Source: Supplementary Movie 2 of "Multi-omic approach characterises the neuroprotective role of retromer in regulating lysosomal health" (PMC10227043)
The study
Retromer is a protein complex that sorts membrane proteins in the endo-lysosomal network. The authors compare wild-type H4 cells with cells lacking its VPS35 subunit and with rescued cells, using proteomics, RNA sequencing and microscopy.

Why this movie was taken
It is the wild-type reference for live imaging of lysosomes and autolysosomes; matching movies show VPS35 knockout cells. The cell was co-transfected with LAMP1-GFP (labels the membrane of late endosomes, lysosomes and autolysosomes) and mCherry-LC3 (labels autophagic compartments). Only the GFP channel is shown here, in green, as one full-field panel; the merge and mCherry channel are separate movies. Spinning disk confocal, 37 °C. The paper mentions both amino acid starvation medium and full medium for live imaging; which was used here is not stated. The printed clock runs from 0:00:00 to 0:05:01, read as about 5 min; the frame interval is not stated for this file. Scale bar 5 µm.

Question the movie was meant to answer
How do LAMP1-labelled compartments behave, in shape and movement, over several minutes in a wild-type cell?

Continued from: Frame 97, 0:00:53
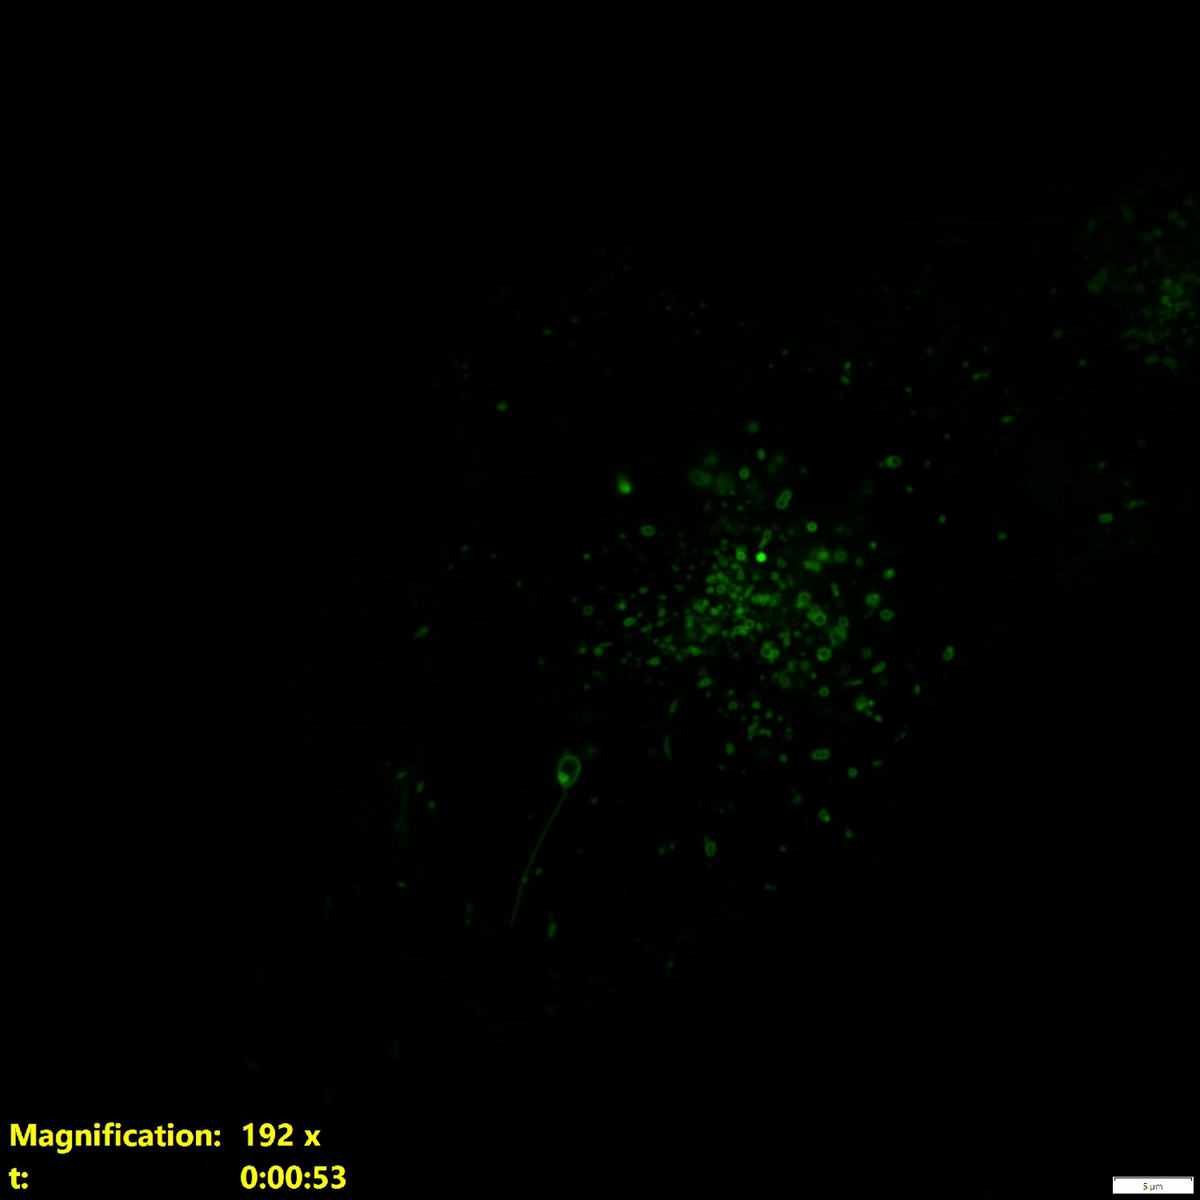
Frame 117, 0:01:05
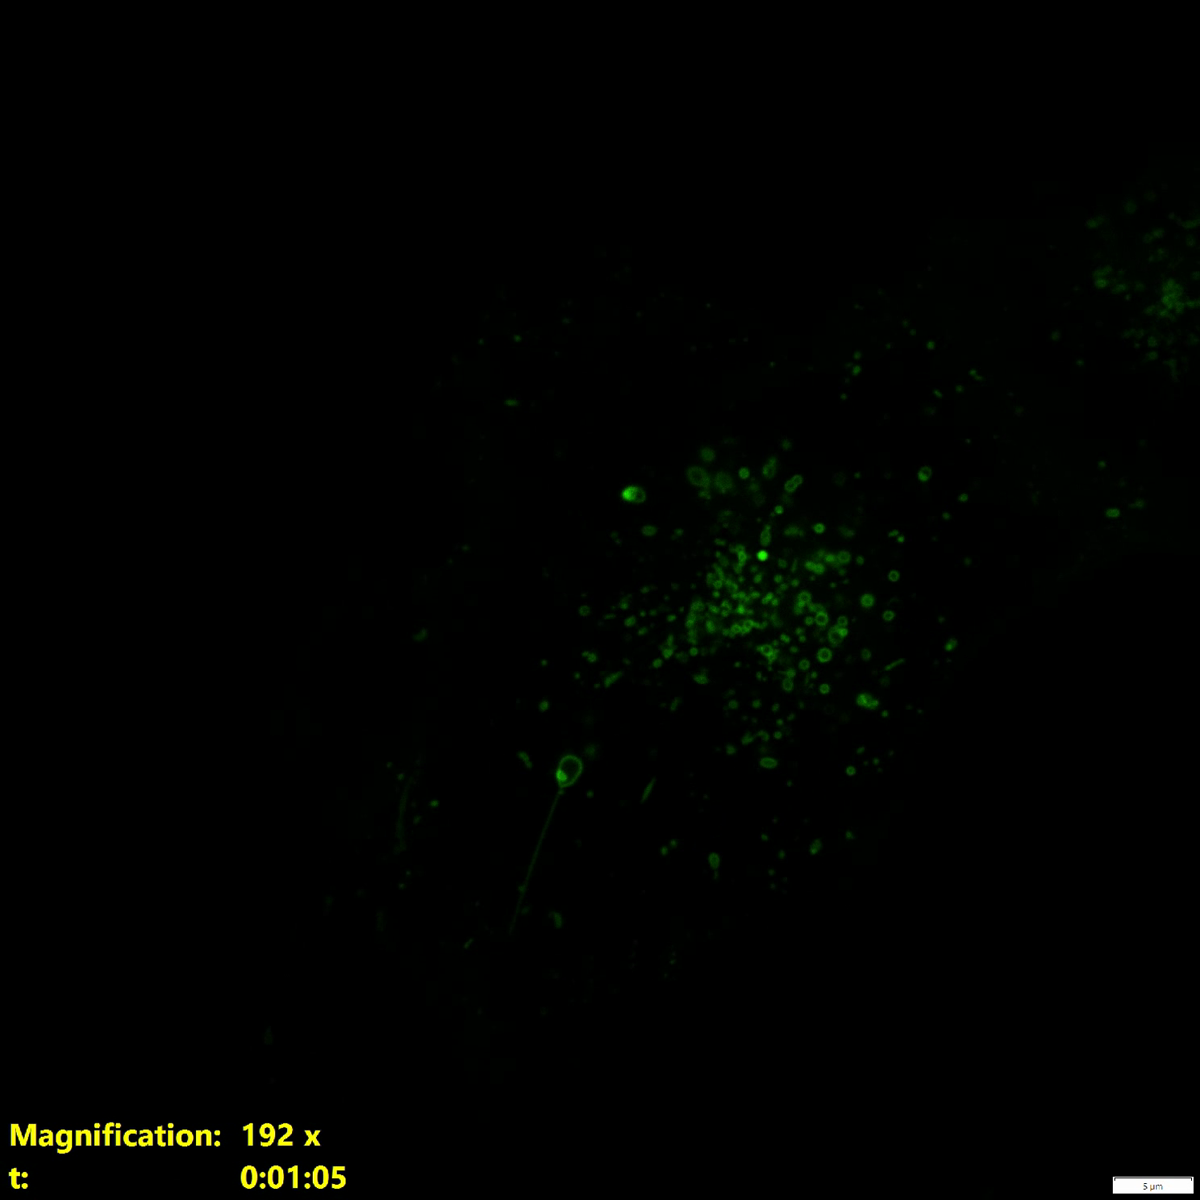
The wild-type cell now holds the large vesicle's tubule under tension without lengthening it much: the tubule stays near 9 µm while its curve straightens and the vesicle remains in place. A motor pulling at the tip, or a shift in the microtubule beneath, could do this. No scission is visible.

The fainter peripheral thread first thickens and kinks at its freed outer end, between about 0:55 and 1:00. It then straightens and extends again to 5 to 6 µm without regaining the spot beyond it. Slack followed by renewed pull fits a detached tubule that recoiled and was caught again better than a change of focus does.

Traffic continues in different directions. A slender rod between the cluster and the large vesicle glides about 3 µm outward, fairly steadily at 0.25 µm/s, consistent with kinesin. An oval ring skirts the cluster's lower edge, covering over 2 µm in 4 s before pausing, so not every run is radial.

The capped vesicle's bright cap swings about a quarter turn around its body near 1:00 yet stays attached. The whole vesicle may have rolled, or a docked lysosome may have shifted around it.

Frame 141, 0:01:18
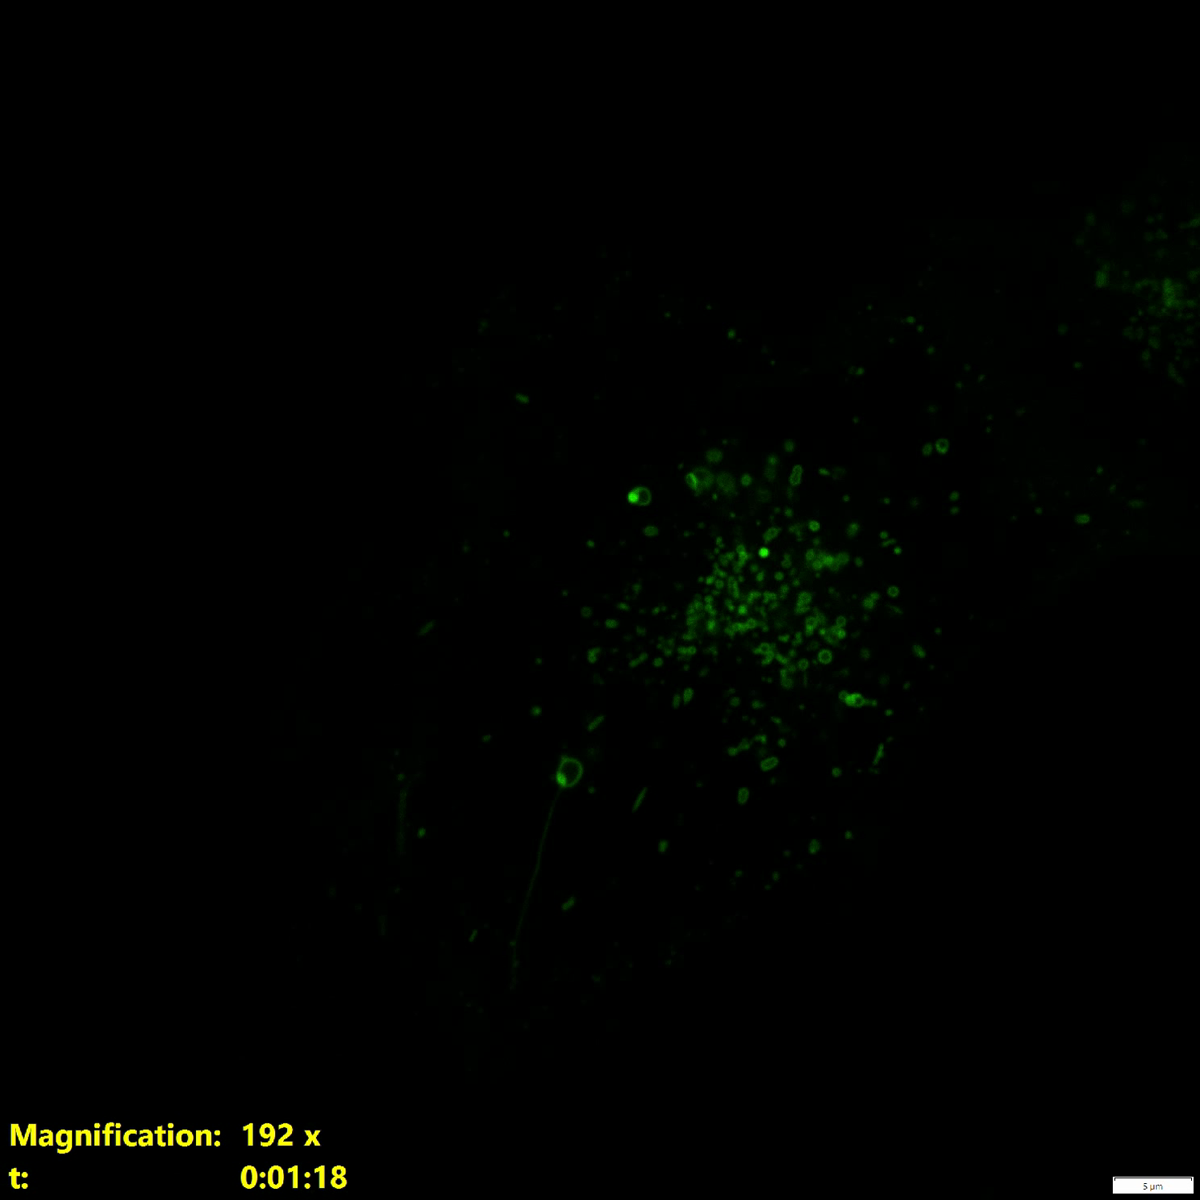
The wild-type cell mixes tension-bearing tubulation with stop-and-go transport. The large vesicle's tubule lengthens only slightly, from just over 9 to about 10 µm at a bright end spot. By 1:18 a faint LAMP1 segment lies some 2 to 3 µm farther along the same line. It may be a resumed extension, a fragment released from the tip, or a separate lysosome on the same track; no break is resolved.

Below the cluster, a ring, probably the one that had a short tail, goes inward about 2.5 µm by 1:09, pauses until about 1:16, then advances nearly 2 µm in 2 s. This suggests dynein pausing against a tether or opposing motors, then re-engaging. A slender rod probably skirts the cluster's outer side, covering about 6 µm by 1:14 near 0.7 µm/s, then almost stops. The rod near the large vesicle slows sharply.

At the cluster's edge, a bright compartment lengthens beside a ring, with a short extension; docking or tubulation could explain it.

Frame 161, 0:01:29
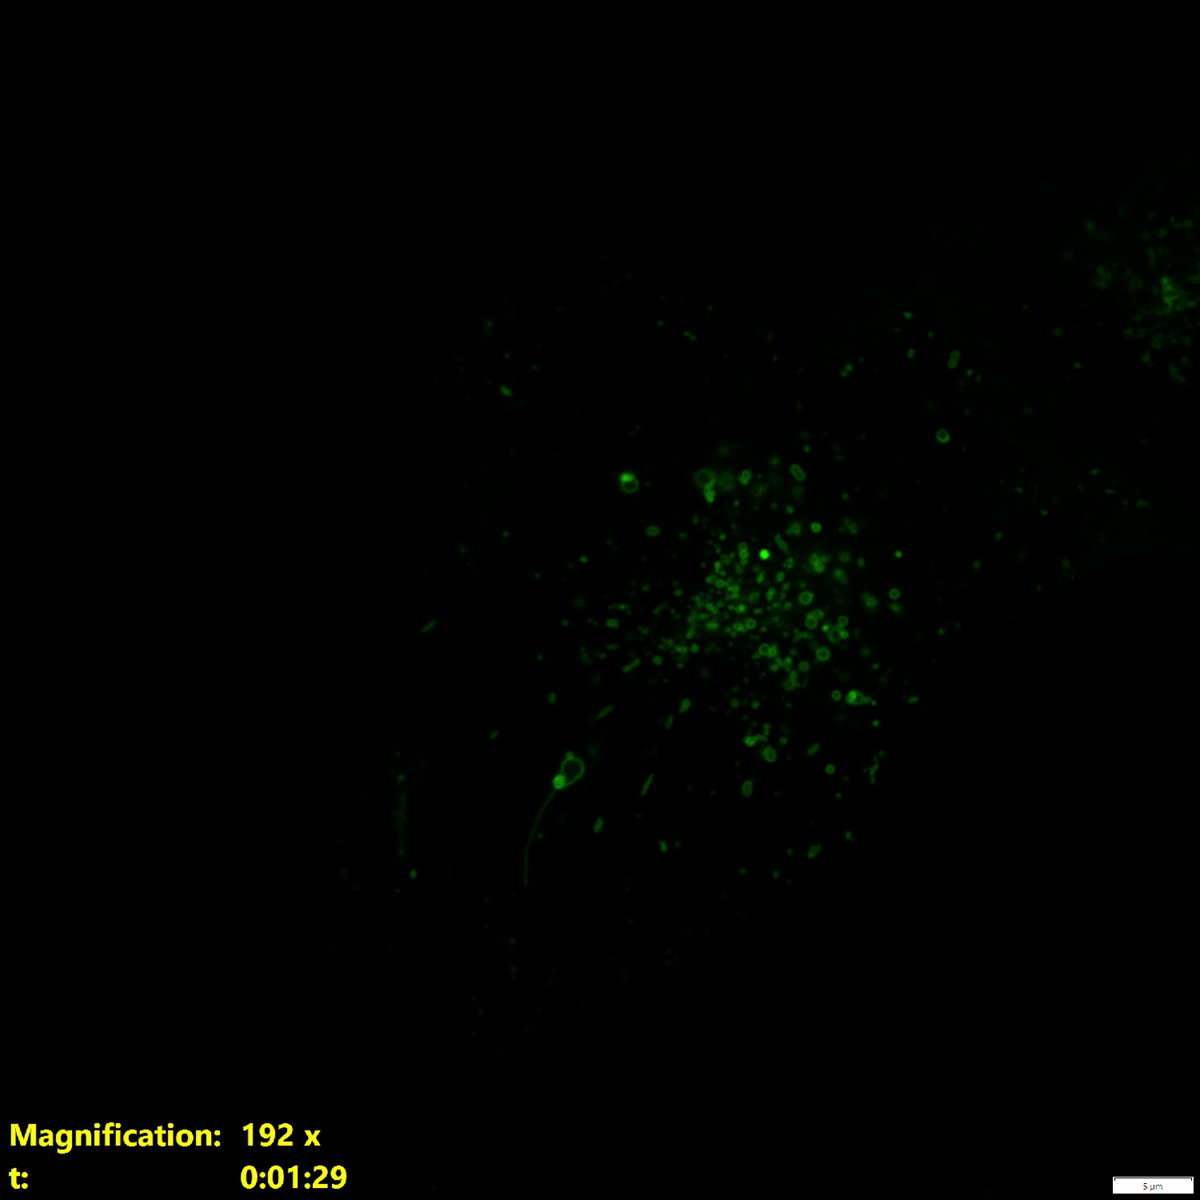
The wild-type cell loses tension in the large vesicle's tubule and takes back part of it. The tubule bows by 1:24 while still about 10 µm long, then shortens to roughly 6.5 to 7 µm between 1:25 and 1:28. That is over 1 µm/s, far faster than it grew. Recoil after the tip lost its motor or anchor fits best. Faint LAMP1 spots remain near the old tip, so scission may have left a distal piece, but no break is resolved. The vesicle becomes teardrop-shaped with a bright bulb at the tubule neck, perhaps because returning membrane collects there.

Near the tubule, a short rod hardly moves until 1:24, then runs about 5 µm inward at roughly 1 µm/s, consistent with dynein engaging. Its start is close in time to the recoil, but a link is only a guess.

The capped vesicle drifts about 1 µm outward while its cap shifts around the body and stays attached. The fainter peripheral thread persists, and most of the cluster stays anchored.

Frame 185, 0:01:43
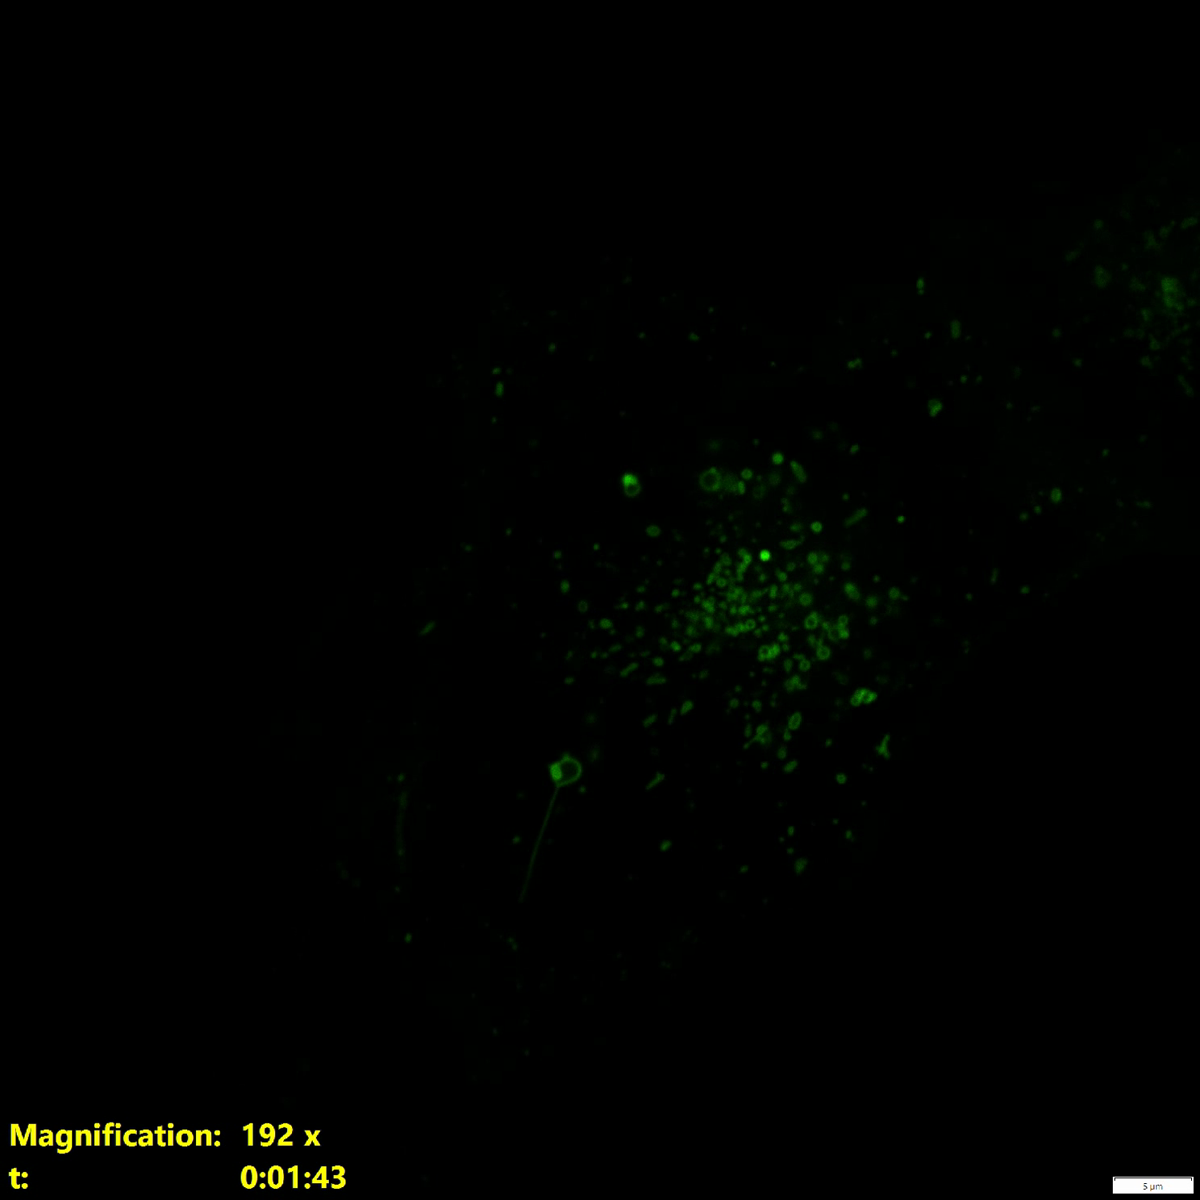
The wild-type cell keeps the shortened tubule rather than retracting it fully, so the fast recoil has given way to a new balance between pull and membrane tension. The tubule stays near 7 µm, reaches about 7.5 µm by 1:40, and becomes straighter, as if a motor or anchor holds its tip again. The parent vesicle rounds up while the bright bulb at its neck flattens against one side. Returned membrane may be spreading into the wall, though a docked lysosome shifting around the vesicle would look similar.

A bright compartment that has been moving along the fainter peripheral thread passes the spot beyond its outer end and travels about 4 µm outward, over half of it by 1:31. The spot and the thread both stay where they are, so the traveller is a separate lysosome, perhaps carried by kinesin on the same track.

At the cluster's outer edge, a ring closes in on the bright compartment, but at least two lumens remain distinct, favouring docking over complete fusion. Nearby, a forked compartment appears from about 1:38; it may be branching membrane or several touching lysosomes. Most of the cluster stays anchored.

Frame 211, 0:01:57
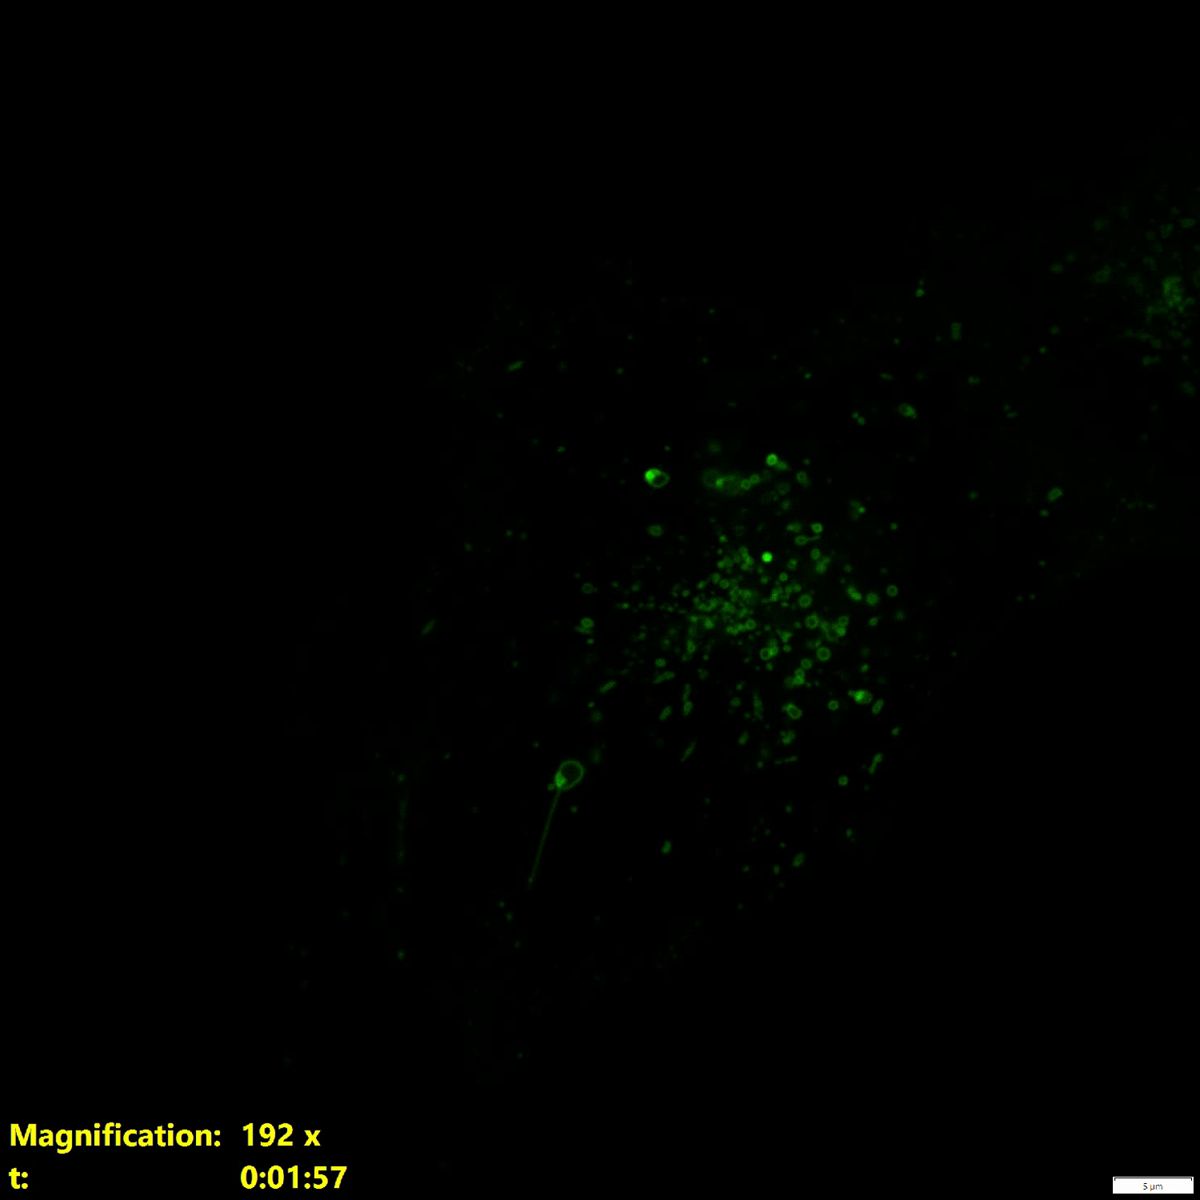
The wild-type cell loses part of its tubule a second time, so the renewed balance between pull and membrane tension lasted only seconds. The large vesicle's tubule stays near 7.5 to 8 µm until about 1:53, snaps back by about 2 µm in roughly half a second, then creeps out again to end between 6 and 7 µm. This sudden slip and slow recovery fits a motor or anchor at the tip letting go and re-engaging. The vesicle is already teardrop-shaped by 1:50, with its bright bulb back at the neck. Here that shape precedes the retraction, so pull on the neck explains it better than returning membrane. No scission is resolved.

The capped vesicle's cap turns to its peripheral side by about 1:50. After 1:52 the vesicle runs about 1.5 µm toward the cluster with the cap trailing, so the cap does not always lead.

Between large vesicle and cluster, a slender rod creeps nearly 3 µm inward, probably by intermittent dynein pull. The fainter peripheral thread persists, and most of the cluster stays anchored.

